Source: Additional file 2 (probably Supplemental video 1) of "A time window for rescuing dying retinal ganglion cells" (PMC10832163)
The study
The authors culture purified primary retinal ganglion cells from 7-day-old rat pups, induce cell death with 5% ethanol, and in some experiments wash the ethanol away to ask whether the injured cells recover.

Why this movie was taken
It belongs to a set of time-lapse films following where and when phosphatidylserine appears on the outer cell surface. Green is annexin A5-FITC, which binds exposed phosphatidylserine and stays in the medium throughout. Only this channel is shown, in one panel. From the file order this is probably the negative control without ethanol, filmed to check the staining and imaging; the file carries no treatment label, so an ethanol-treated culture cannot be excluded. Spinning disk microscopy; per the methods, each frame is a maximum projection of 10 planes 1 µm apart, one every 10 min. The printed clock (h:min) runs from 00:00 to 05:50. No scale bar.

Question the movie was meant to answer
Does annexin A5 staining of cell bodies and neurites change over the filming period, and if so where and when?

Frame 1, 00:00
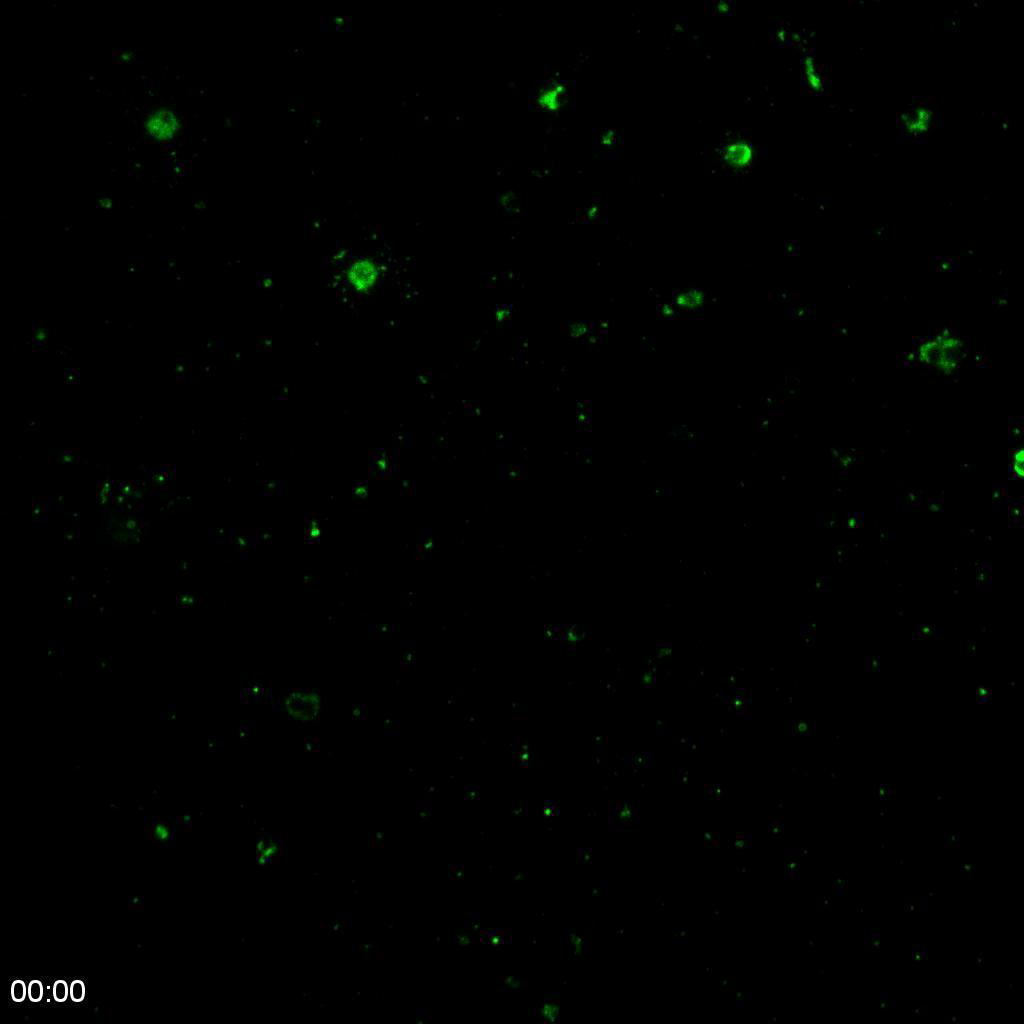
Retinal ganglion cells are the retina's output neurons, here purified from rat pups and growing in culture with cell bodies and neurites. A healthy neuron keeps phosphatidylserine on the inner leaflet of its plasma membrane: ATP-driven flippases return the lipid inward, while scramblases stay mostly inactive. In dying cells, caspases or high calcium can activate scramblases and caspases can disable flippases, so the lipid reaches the surface, where it can mark a cell or neurite for phagocytes. Annexin A5 binds it there, so intact neurons should be nearly invisible in this channel, and the film asks whether, where and when that asymmetry fails.

At the start, a small set of bodies already binds annexin A5. Some are rounded with a stained rim or mottled surface, and others are irregular clumps, one surrounded by small stained particles. These are probably cells that died or were damaged during purification and culture; a ruptured membrane would also let annexin reach the inner leaflet. The many scattered puncta are probably debris, vesicles or neurite fragments, though local exposure on living neurites could look the same. No continuous neurite is outlined, so there is no sign yet of widespread exposure. Unstained neurons cannot be counted here, so the stained fraction is unknown.

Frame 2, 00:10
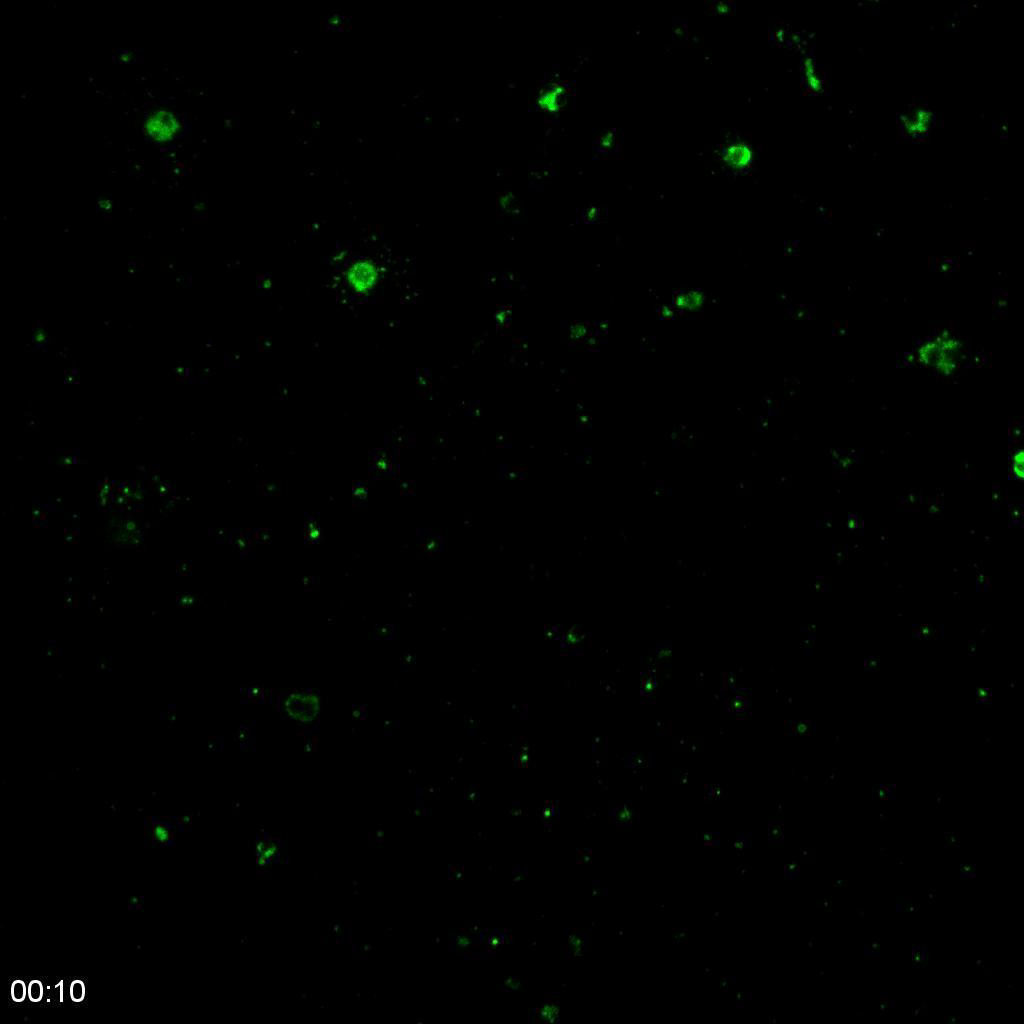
The neurons show no clear new loss of membrane asymmetry over these ten minutes. The same bodies bind annexin A5 as before, no additional cell body has become stained, and no neurite has emerged as a continuous outline. The rounded and clumped bodies keep their form and roughly their brightness. Slight sharpening of some rims is too small to separate from a focus change, so there is no good evidence that these cells are exposing more phosphatidylserine.

Most of the scattered puncta hold their positions relative to the bodies, including the particles around the rounded cell. This suggests they are attached to the substrate or to unseen neurites rather than drifting freely in the medium, but it does not tell debris from local exposure on a living process. The stability fits an untreated culture, although ten minutes is too short to rule out a slower response to ethanol.

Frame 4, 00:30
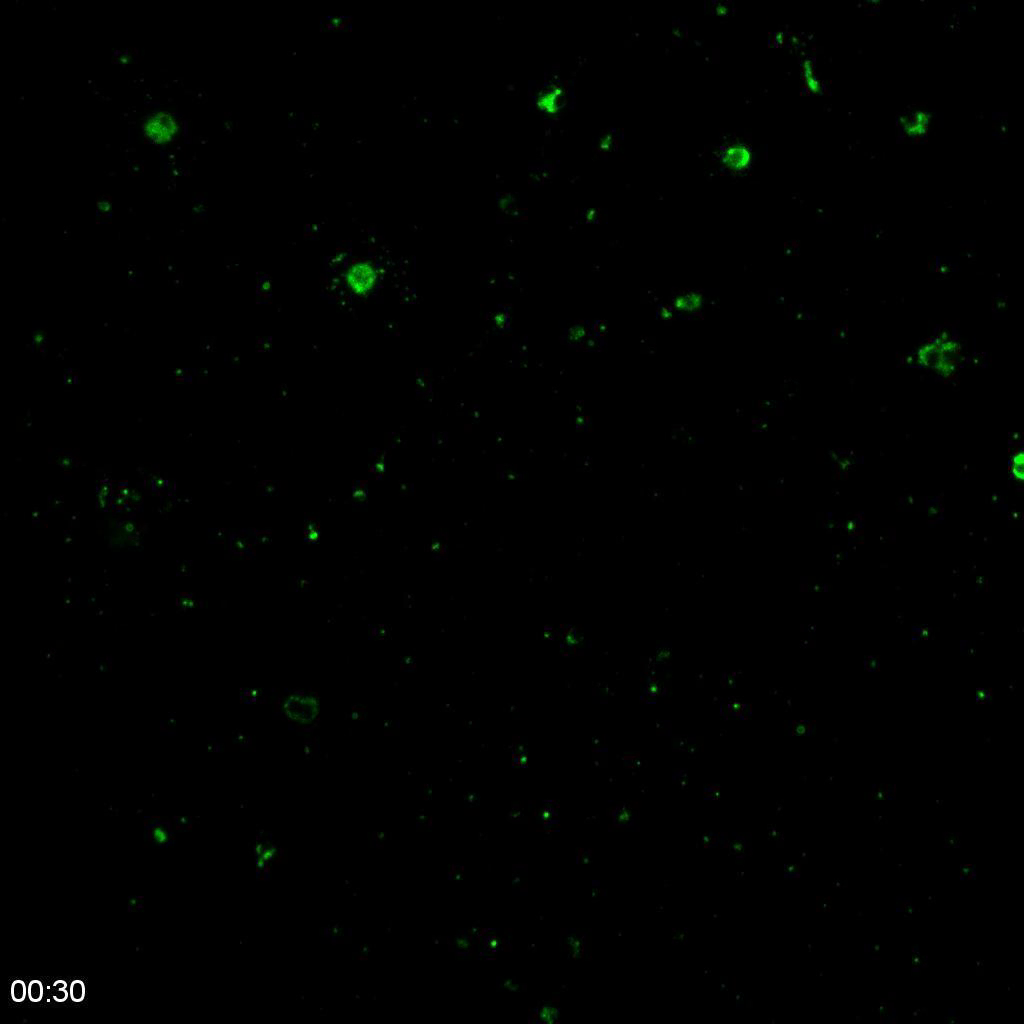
The neurons still give no sign of a new loss of membrane asymmetry. After thirty minutes with annexin A5 in the medium, the same bodies are stained at about the same intensity, no new cell body has appeared, and no neurite is outlined. The stained bodies do not swell, bleb or break up, and the particles around the rounded cell keep their arrangement. This fits cells whose exposure and annexin binding had already levelled off before filming, such as corpses left from purification, rather than cells now progressing through death.

A few puncta shift slightly relative to their neighbours, by much less than a cell body's width, while most stay put. Those few are probably fragments on flexible tethers or carried by moving, unstained neurites, which this channel cannot show. Their movement is not new phosphatidylserine exposure. Low, stable staining remains compatible with an untreated culture, but does not exclude a delayed response to ethanol.

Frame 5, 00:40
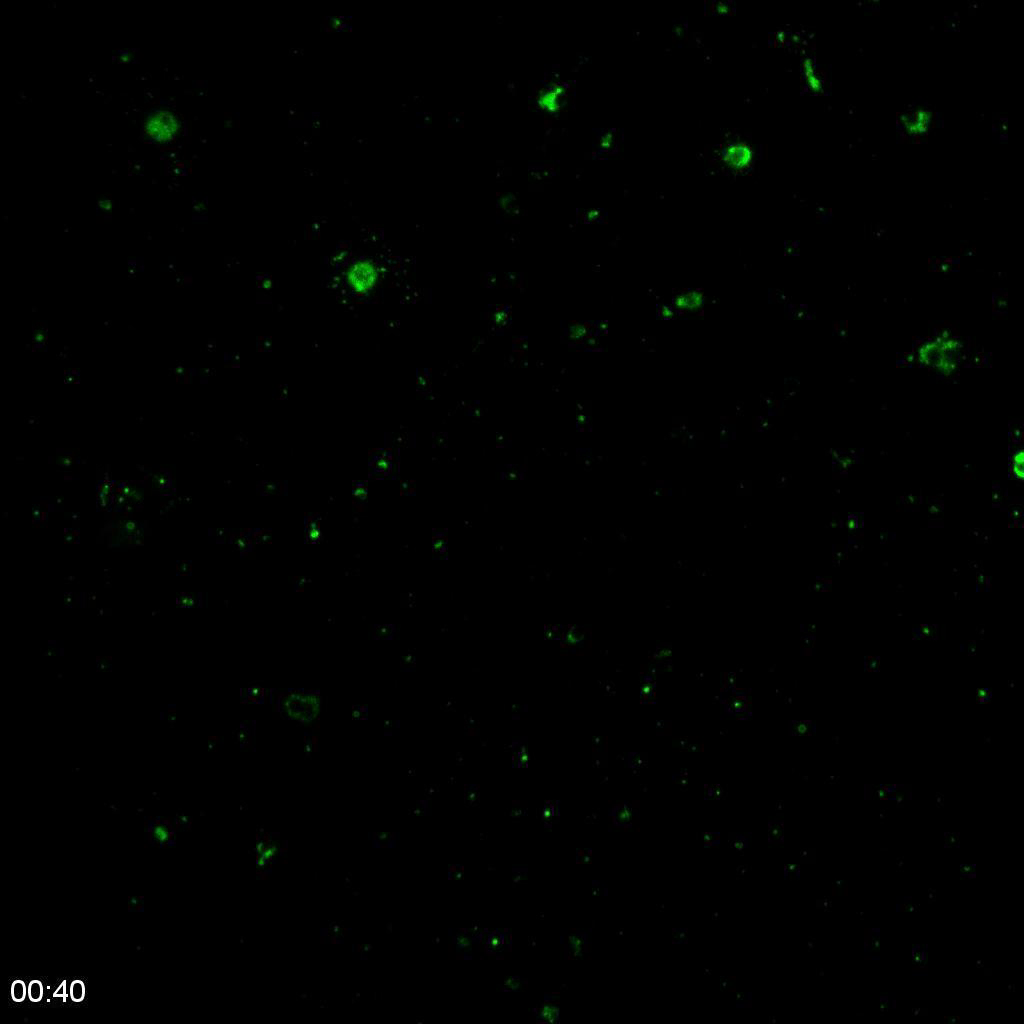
The neurons still show no new loss of membrane asymmetry at forty minutes. No further cell body binds annexin A5, no neurite is outlined, and the rounded and clumped bodies keep their form and approximate brightness. The particles around the rounded cell also hold their arrangement, so that body is not visibly shedding more membrane.

A few small annexin-positive fragments move independently of the slight shift shared by the whole field, which is probably stage drift. One bright punctum in the lower half travels about a quarter of a cell body's width against that shift, and a small fragment among the upper bodies appears to turn in place. These are probably loosely tethered debris or particles carried by unstained neurites. Active transport cannot be shown at ten-minute intervals, and the movement does not indicate new phosphatidylserine exposure. The culture remains at its starting level of staining, as expected without ethanol, though a later response is still possible.

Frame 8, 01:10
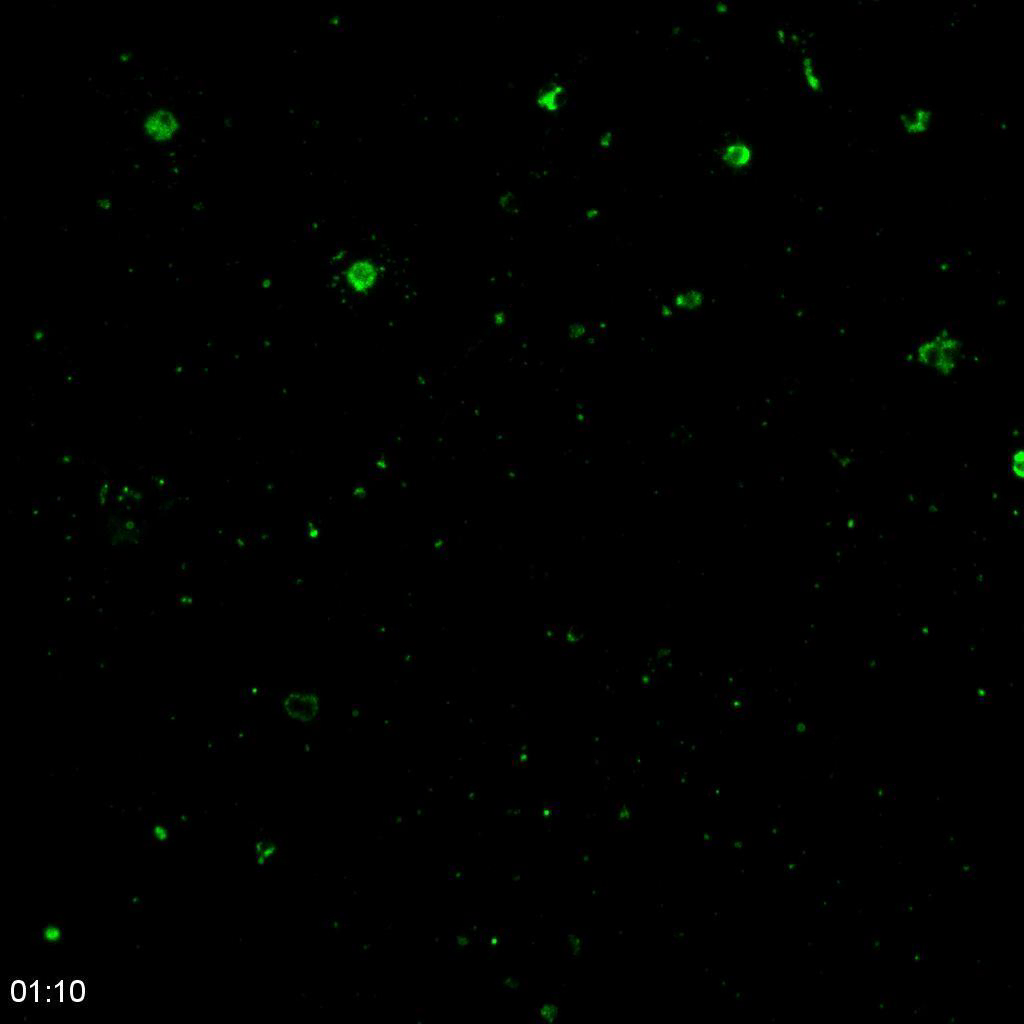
The attached neurons show no new loss of membrane asymmetry that stands clear of focus. One faintly stained, cell-sized patch beside a cluster of puncta at the left, which holds one small round annexin-positive body, looks clearer at 01:00 and 01:10 than at 00:40. The long-stained bodies sharpen and brighten in the same frames, by up to about a quarter, so a shared change of focus probably explains the patch as well. It could be a flattened remnant, or a cell with a low level of exposed phosphatidylserine or a leaky membrane.

The most obvious newcomer, a bright compact body at the lower left, is not a neuron turning positive in place. It is already stained at the field's lower edge at 00:50, then moves nearly two soma diameters between frames and changes direction. It is smaller than the rounded somata, so it is probably a loose apoptotic fragment or shrunken corpse carried by the medium.

The established bodies keep their form and no neurite becomes outlined. This still fits an untreated culture, though it does not prove it.

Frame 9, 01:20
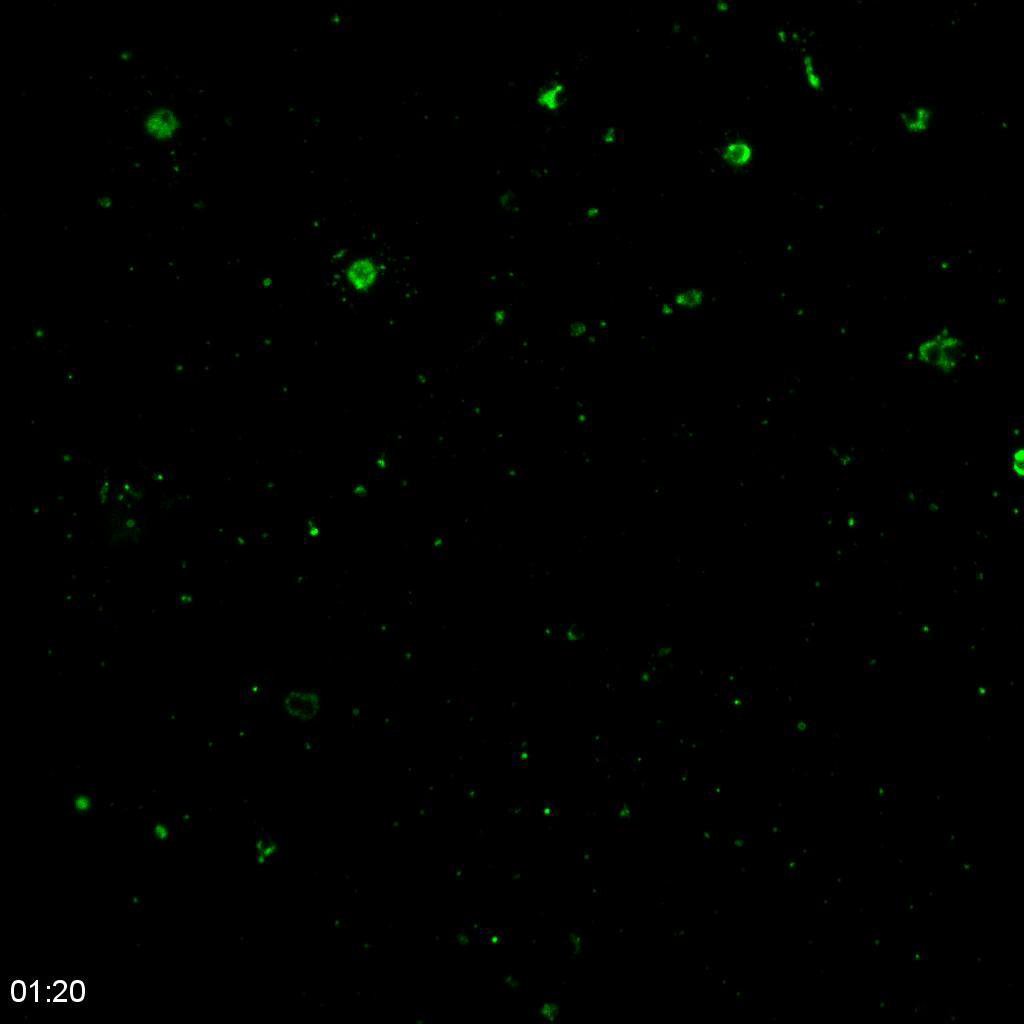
The attached neurons show no new loss of membrane asymmetry: no further cell body binds annexin A5, no neurite is outlined, and the established bodies keep their form. The faint cell-sized patch at the left, the one candidate for new exposure, does not continue to brighten. It looks slightly dimmer, but several settled bodies also look a little softer, so a small focus change could account for this. The earlier rise therefore remains unconfirmed, and the dip is not evidence that the cell has pulled phosphatidylserine back inside.

The loose compact body travels about four soma diameters in ten minutes while its attached neighbours stay put. It keeps its compact shape and stays strongly stained, which supports a detached apoptotic fragment or shrunken corpse, probably carried by convection in the medium. Its new position says nothing about where neurons are dying. The culture still fits an untreated control, without proving it.

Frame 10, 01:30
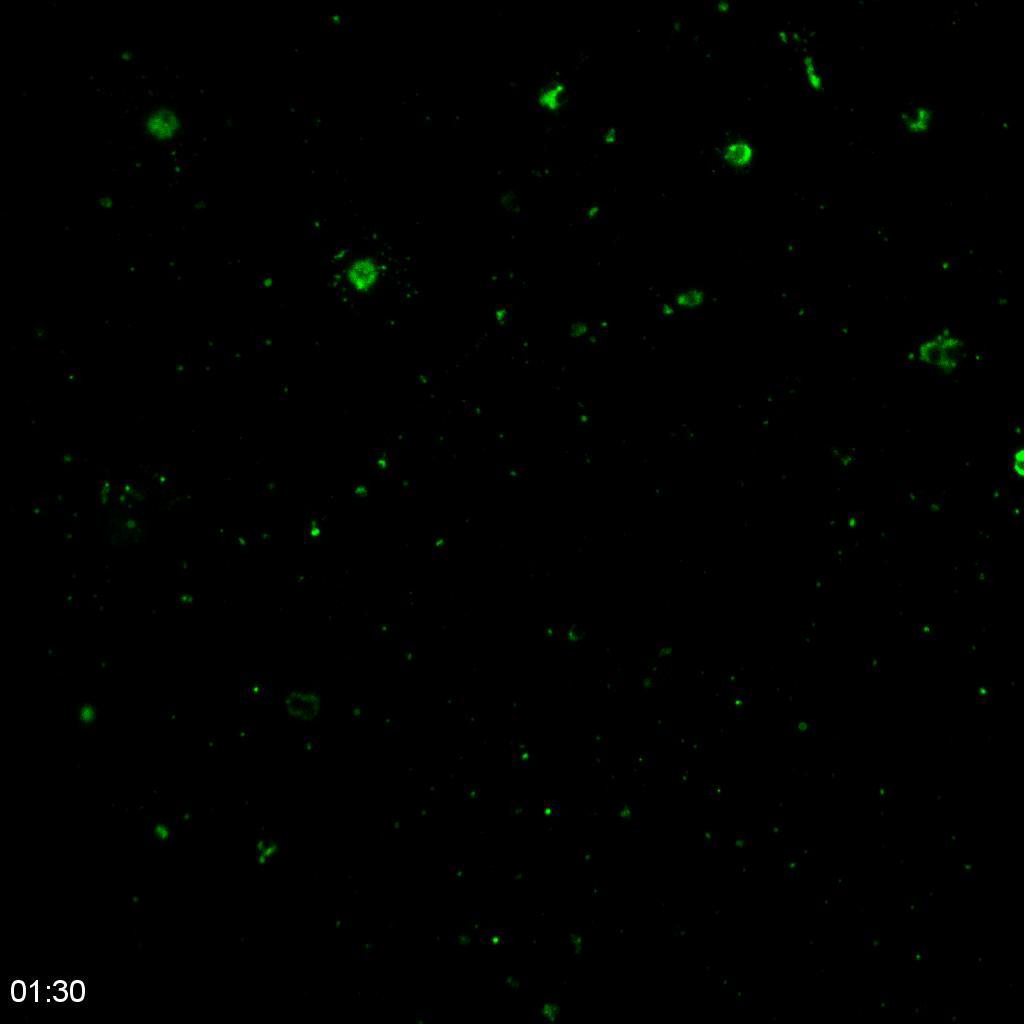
The attached neurons still keep their membrane asymmetry as far as annexin A5 can show: no new cell body is stained, no neurite is outlined, and the rounded, ring-like and clumped bodies hold their form and approximate brightness. The faint cell-sized patch at the left neither strengthens nor spreads. A neuron progressing through death would be expected to keep gaining annexin, so this stall weakens the case for new exposure there, and a flattened remnant or slight focus changes become more likely.

The loose compact body moves again, by nearly three soma diameters, while the ring-like body and clumps around it stay put. It remains compact but looks slightly softer and dimmer, probably because it is shifting in depth rather than losing phosphatidylserine. One small punctum near the left edge also fades sharply while its neighbours do not; it may have lifted off or left the imaged depth. Neither change reports death of an attached neuron.

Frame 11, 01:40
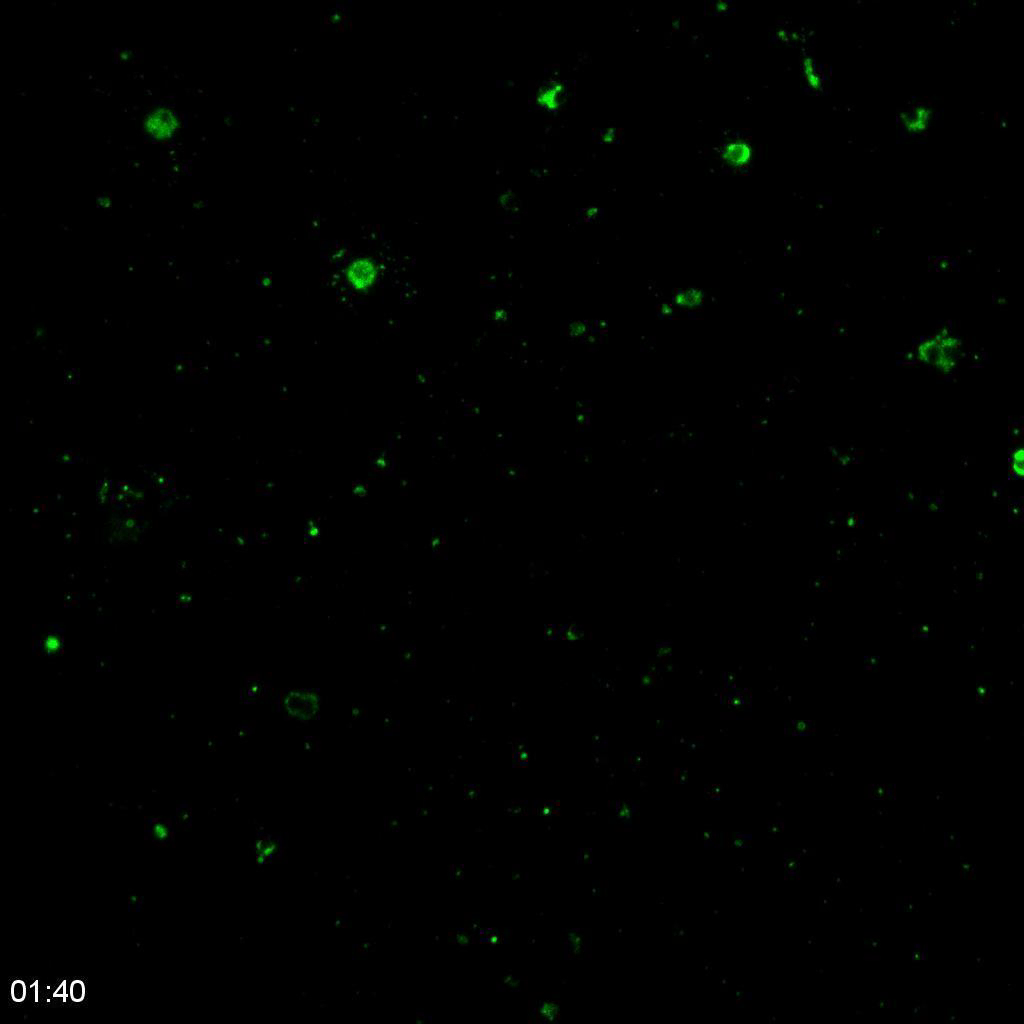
The attached neurons show no new loss of membrane asymmetry: no additional cell body binds annexin A5 and no neurite becomes outlined. The faint cell-sized patch at the left looks slightly clearer again, but the rims of the ring-like body and several settled bodies also sharpen. Its visibility is therefore following focus across the field, not a steady gain of annexin, which further weakens the case for a neuron progressively exposing phosphatidylserine there. A flattened remnant or a cell with low, stable exposure would fit better.

The loose compact body travels a further two to three soma diameters, toward the patch, and looks bright and crisp again. This recovery supports the idea that its earlier dimming came from a change in depth, with its surface phosphatidylserine remaining available to annexin. It is still probably a fragment or shrunken corpse carried by the medium. After 100 minutes the culture still fits an untreated control, although a slow ethanol response cannot be excluded.

